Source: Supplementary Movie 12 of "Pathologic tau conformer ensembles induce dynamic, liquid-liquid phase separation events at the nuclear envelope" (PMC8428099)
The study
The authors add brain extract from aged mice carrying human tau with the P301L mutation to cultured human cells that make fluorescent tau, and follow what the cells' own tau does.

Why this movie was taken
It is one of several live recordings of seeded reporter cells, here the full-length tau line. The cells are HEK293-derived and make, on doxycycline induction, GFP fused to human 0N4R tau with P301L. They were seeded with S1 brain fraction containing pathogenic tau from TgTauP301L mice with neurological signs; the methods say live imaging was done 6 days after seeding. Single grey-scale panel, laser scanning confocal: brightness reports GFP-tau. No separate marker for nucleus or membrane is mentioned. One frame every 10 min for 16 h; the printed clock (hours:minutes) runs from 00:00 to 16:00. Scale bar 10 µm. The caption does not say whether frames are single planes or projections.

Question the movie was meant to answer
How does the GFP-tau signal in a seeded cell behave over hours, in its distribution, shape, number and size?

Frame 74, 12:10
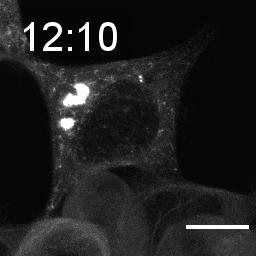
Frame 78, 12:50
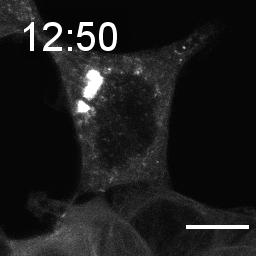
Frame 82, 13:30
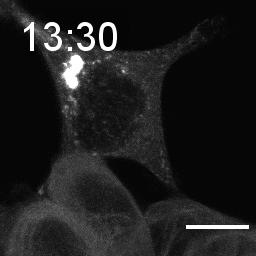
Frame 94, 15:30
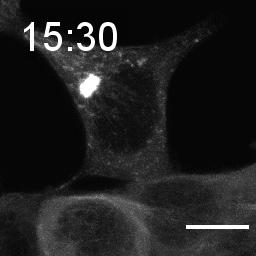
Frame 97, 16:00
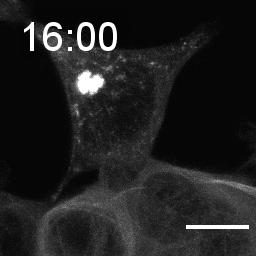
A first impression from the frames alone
Two encounters have different outcomes: near-contact at 12:00 is reversed, while contact from 13:10 lasts to the end. Seen: the deposits touch or nearly touch at 12:00, lie about 2 µm apart at 12:10, come together again, and are bridged from 13:10 with no second deposit afterwards. Inference: lasting adhesion may need a particular face, contact area, dwell time or local factor, so contact need not be the rate-limiting step in merging. Alternative: at 12:00 they may only have overlapped in depth.

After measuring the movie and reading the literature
Tau clumps meet, part, and later join
In one living cell two bright tau clumps came within about half a micrometre, moved apart and joined about an hour later, and the images cannot tell whether the first meeting was a real touch or a near miss blurred by glare.

The claim needs a 3D gap and contact measurement, and this movie cannot give one: it is a single saturated view every 10 min. What follows rests on one cell and one pair with one reversed and one lasting encounter.

A cell with aggregated GFP-tau holds a large lobed body and a smaller deposit beside the nucleus. The sequence the first reader saw is real. Measured edge to edge, the gap is 0.5-0.6 µm at 11:50, closed at 12:00, 1.4-1.8 µm at 12:10, mostly 0.5-1.4 µm until 13:00, and one body is present in 18 of 18 frames from 13:10.

Whether contact failed at 12:00 is not settled. The bright cores are still about 0.3 µm apart. Sliding the bodies together computationally, adding glow but no bridge, reaches the observed saddle at about 3 px in 7 of 8 frames; frame 78 does not. So a near miss suffices, but a small touch or a depth offset is not excluded. From 13:10 the neck is 1.3 µm rather than 0.6 µm and widens, so the two encounters were not equal contacts with different outcomes. That removes the support for a special face, dwell time or coat, none of which was labelled.

Two results go against a simple near-miss account. The halves of the upper body look broadly joined at 00:30-01:00, part by over 1 µm, and rejoin, so a wide join can reverse in the image. In Movie 11, one pair parts after 8 of 9 joined runs and still shows two lobes at the end. Without depth data, true contact is unproven in both. Movie 2 shows one lasting union with no reversal in sampled frames; the non-transgenic control has no bodies in 5 sampled frames. Another result weakens the union itself: in 8 of 8 frames from 14:30 to 15:40 the final body is no larger in outline than the large body alone, so conserved mass is not shown.

The paper prints this cell in Supplementary Fig. 2b as droplet fusion and skips 12:00-13:10; it also cites earlier tau aggregate fusion and fission. The nearest paper I opened, on polyglutamine in HEK cells, reports frequent collisions, fusion and fragmentation. What is left as new is one timed example at a larger size. The lead worth a fast z-stack is the Movie 11 pair, which may qualify the account of these bodies as freely fusing droplets.

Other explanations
1. True contact that failed to stick (the first reader's inference). For: the scored pair in Movie 11 parts after 8 of 9 joined runs (also seen), and the upper pair here parts after a broad join. Against: no bridge is needed at 12:00, and the later encounter is closer, so the two are not equal contacts with different outcomes. About 25%.

2. Overlap or offset in depth at 12:00. For: Z-stacks were taken and plane or projection is unstated. Against: nothing direct. About 20%. It would apply equally to Movie 11 and the upper pair.

3. Separate question: the lasting union is apparent, with the lower body over, under or out of the slice. For: area is no more than the big body alone in 8 of 8 frames 88-95. Against: a continuous chain at 13:10-13:30, a hook of 595 px at 14:10, lobed 520 px at the end, and no second object in 18 of 18 frames. About 20%.

4. Drift or splice: gap is relative, so whole-frame drift cannot make it. Saturation is the main bias and is treated above.

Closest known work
Nearest opened: PMC6322900 (by passages). Live super-resolution of polyglutamine aggregates in HEK cells: collisions and contacts, frequent fusion and fragmentation, mostly by diffusion. Same: reversible joining in HEK-derived cells. Differs: protein, and clusters mostly under 500 nm. Left as new: only one timed example for tau bodies of several µm, not a new kind of behaviour.

PMC8428099 (source, by passages): same movie, reports fusion and cites earlier tau 'fusion' and 'fission'; no scoring of failed encounters. Its ref. 41 was not found or opened and is known only through that sentence; it may already cover this.

PMC1090566 (by passages): EB1-fragment aggresomes in COS-7; particles incorporate and were never seen to detach. Differs: opposite for detachment, another protein.

PMC8368079 (by passages): yeast huntingtin inclusions grow by collision and coalescence; no paired outcomes.

PMC7882582 (by passages): turnover of tau inclusions in brain slices; nothing found on merging or splitting.

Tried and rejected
First segmentation counted the scale bar as a body, so its gaps were discarded; a check failed on the bar position; both redone in a check. Area as a test of conserved mass was rejected because the bodies are saturated and outline varies with focus and orientation. Neck width as a rule for lasting joins was rejected because the upper pair parted after a broad join. The Movie 11 run count depends on threshold and on an area cut-off, and small neighbouring bodies may inflate it; parting is also visible by eye. Searches for ref. 41 did not find it.

